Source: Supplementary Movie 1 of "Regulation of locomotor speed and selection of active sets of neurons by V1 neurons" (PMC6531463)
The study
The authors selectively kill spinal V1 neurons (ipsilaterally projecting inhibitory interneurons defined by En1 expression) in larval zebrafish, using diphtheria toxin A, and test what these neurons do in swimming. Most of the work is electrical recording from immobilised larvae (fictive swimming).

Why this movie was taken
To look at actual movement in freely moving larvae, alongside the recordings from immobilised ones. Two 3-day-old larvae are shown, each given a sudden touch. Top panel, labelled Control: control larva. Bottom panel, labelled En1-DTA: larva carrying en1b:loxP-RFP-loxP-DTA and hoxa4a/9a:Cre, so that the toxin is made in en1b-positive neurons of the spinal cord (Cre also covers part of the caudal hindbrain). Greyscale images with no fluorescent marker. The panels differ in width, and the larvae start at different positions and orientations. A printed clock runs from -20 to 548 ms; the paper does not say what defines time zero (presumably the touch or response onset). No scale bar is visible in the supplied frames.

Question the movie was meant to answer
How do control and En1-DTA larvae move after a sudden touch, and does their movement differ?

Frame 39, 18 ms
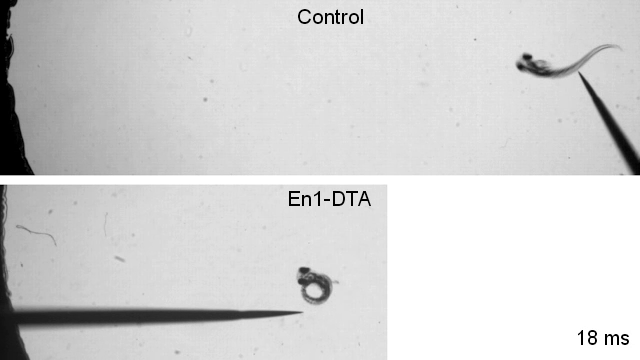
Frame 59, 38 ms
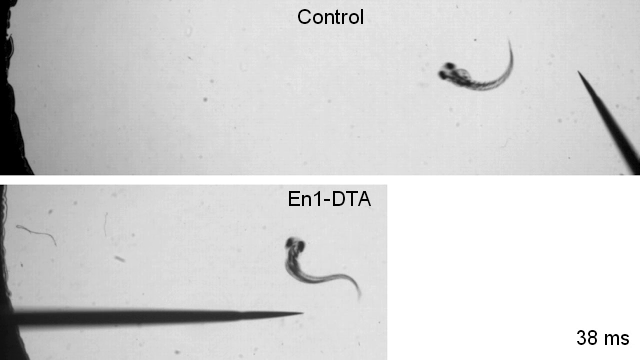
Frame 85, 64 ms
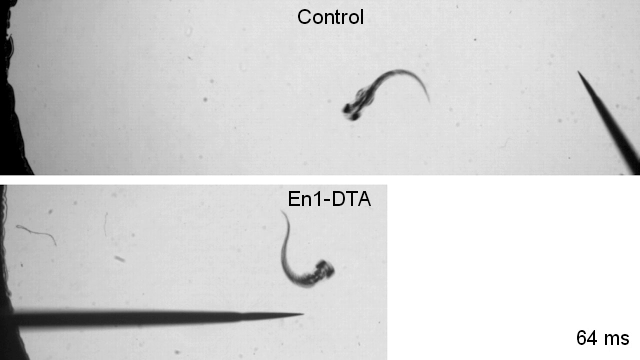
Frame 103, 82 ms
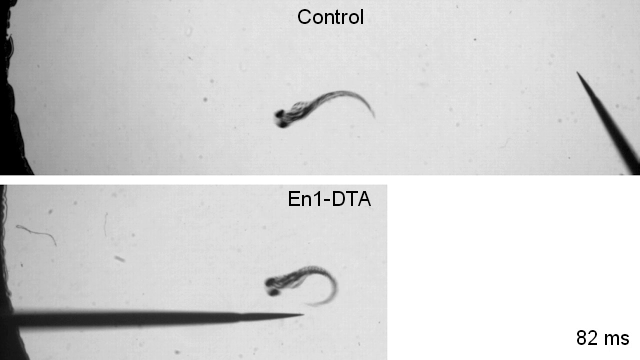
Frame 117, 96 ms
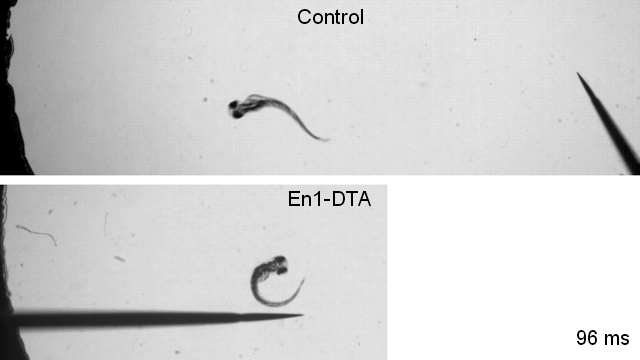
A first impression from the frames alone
The alternating swings decay on one side only, so the larva ratchets round to a new heading. Seen: bends 1, 3, 5, 7 and 9 (about 28, 77, 126, 174 and 202 ms) and the bend near 239 ms all end with the head in nearly the same direction, within roughly 35 degrees of the heading on which it later swims forward. The intervening bends on the other side fall short step by step: by eye about 170-190 degrees from that heading at 50-61 ms, about 165 at 102-109 ms, about 130 at 142-146 ms, about 90 at 190 ms, about 65 at 220 ms and about 10 at 270 ms. Symmetric decay should settle midway between the two extremes. Instead the swings converge on the extreme belonging to the first-coil side, a net turn of about a quarter circle. The notes considered asymmetry only in timing and dropped it. Inference: excitation from the touch may stay lateralised over many cycles and normally be evened out by V1 inhibition. Alternatives are uneven ablation, probe contact, or body mechanics.

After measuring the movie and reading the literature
Small one-sided bending bias swings larva onto new heading
In the one filmed larva lacking spinal V1 neurons (1 of 1), bends toward the first escape side were 6-29% deeper than the opposite bends in 5 of 5 strong tail-beat cycles while its swing centre turned a further 126 degrees; with one fish per group, whether losing V1 neurons causes the bias is untested.

First, the limits: this is one larva without spinal V1 neurons and one control, one response each. Whether V1 loss, the touched side, or this fish's own habit causes the asymmetry cannot be tested here.

A touched larva bends away into a C, bends back and swims off. In the ablated larva the first coil turns the head 320 degrees left, and the counter-bend brings it almost all the way back, to 36. The left swings keep ending near 320-360 degrees, while each right swing falls further short: 113, 157, 204, 230, 294 (eye check within about 9 degrees in 90% of frames). The reader's observation is real, though the first right swing was underestimated by about 90 degrees.

'Decay on one side' describes the head, not the bending. Bends shrink on both sides, but left bends are deeper in 5 of 5 strong cycles: 1.29, 1.17, 1.21, 1.13 and 1.06 times. The anterior half agrees in 4 of 5. Curvature summed over time is less clear, favouring left at 4 of 7 body positions, with right excess toward the tail. In weak swim the left bias is gone: 1.01, 0.91, 0.92.

Does this bias suffice? In a drag model without a probe, the measured shapes gave a drift of 102-143 degrees, bracketing the measured 126; equalising the curvature peaks left about 25; symmetric decay gave none. A synthetic wave shows the same bias turning far more when bends are large. The model is incomplete: it underestimates total rotation in both fish and ignores inertia.

The tail overlaps the probe at 102-113, 142-165 and 191-198 ms. The asymmetry precedes contact, and no outside push is needed, but contact may have shaped later bends, and most of the drift comes after it.

The control, also touched on the right and first bending left, later favours right in 8 of 9 cycles and drifts about 23 degrees back. A bias of comparable size therefore occurs in an intact fish, and large bends alone could amplify it.

The source passages, Figs 2 and 7 and supplements read report large, prolonged bends but nothing on heading or balance. The nearest opened paper finds turn asymmetry confined to the first undulation in intact larvae (PMC3752323), under different stimuli. What is new is one case of asymmetry over five cycles. Many larvae touched left and right, away from obstacles, would decide it: bias following touched side supports lateral drive; bias fixed per fish or random refutes it.

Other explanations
1. Probe contact, 15% as main cause. For: midline on or within 4 px of the probe image at 102-113, 142-165, 191-198 ms; the third right bend plateaus there; only +45 of the +126 deg drift separates the first two midpoints, the second bend just meeting the probe, so up to +81 could include bends shaped by contact. Against: asymmetry is present in bends at 50-99 ms, before contact, and at 218 ms, clear of it; no outside torque is needed in the drag model. The model uses measured shapes, so it cannot exclude contact having altered those shapes. The tail appears on both sides of the probe and may pass above or below.
2. Symmetric decay plus body mechanics, 5%: zero drift in the synthetic test, though a resistive model leaves out inertia.
3. Fixed asymmetry of this fish, 20%. Against: weak swim shows no left bias (3 cycles, 0.91-1.01). A bias confined to strong contraction is not excluded.
4. Uneven ablation, 8%: paper counts 0.1 against 36.1 V1 cells per hemisegment, but not in this fish and not by side.
5. Ordinary individual or trial bias amplified by large bends, 40% (overlaps 3). For: the control shows a bias of comparable size the other way (8 of 9 cycles) with a drift of about 23 deg.
6. Tracking bias, under 5%: eye check; tail positions in tight coils and under the probe were not independently checked.

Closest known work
Nearest: PMC3752323 (opened): turns in intact larvae come from an asymmetric first undulation; later ones are nearly identical to forward swims; vSPN ablation removes the asymmetry. Same: asymmetric undulation sets net heading. Left as new: in 1 V1-ablated larva the asymmetry is seen in 5 strong cycles of a touch escape. The comparison is across stimuli (visual/spontaneous against touch), not matched.
PMC6531463 (source, opened): prolonged, very large bends; no asymmetry or heading found.
PMC4904276 (opened): touch gives contralateral C-turn in 100% (n = 8 larvae), then flips; passages read do not analyse later asymmetry.
PMC4978520 (opened): hindbrain feedforward inhibition sets first escape side; different neurons.
PMC11930232, PMC12180146, PMC7481021 (openings only): larval kinematics or mechanics without V1 loss.
Searches on V1/inhibitory ablation with free-swimming kinematics found no matching report.

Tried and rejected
Frame duplication: none. Background tracker runs stopped between calls; rerun resumably. K-means eye check failed, replaced by blob filter. Symmetric decay: zero drift in synthetic wave. Zero-momentum model: underestimates rotation. Probe as sole driver: asymmetry precedes contact, but contact shaping of later bends not excluded. Fixed bend bias: absent in 3 weak-swim cycles. Control as a second ratchet: it drifts slightly the other way. The 1.49 total and 1.73 anterior ratios near 255-271 ms were left out because they mix strong and weak bends.

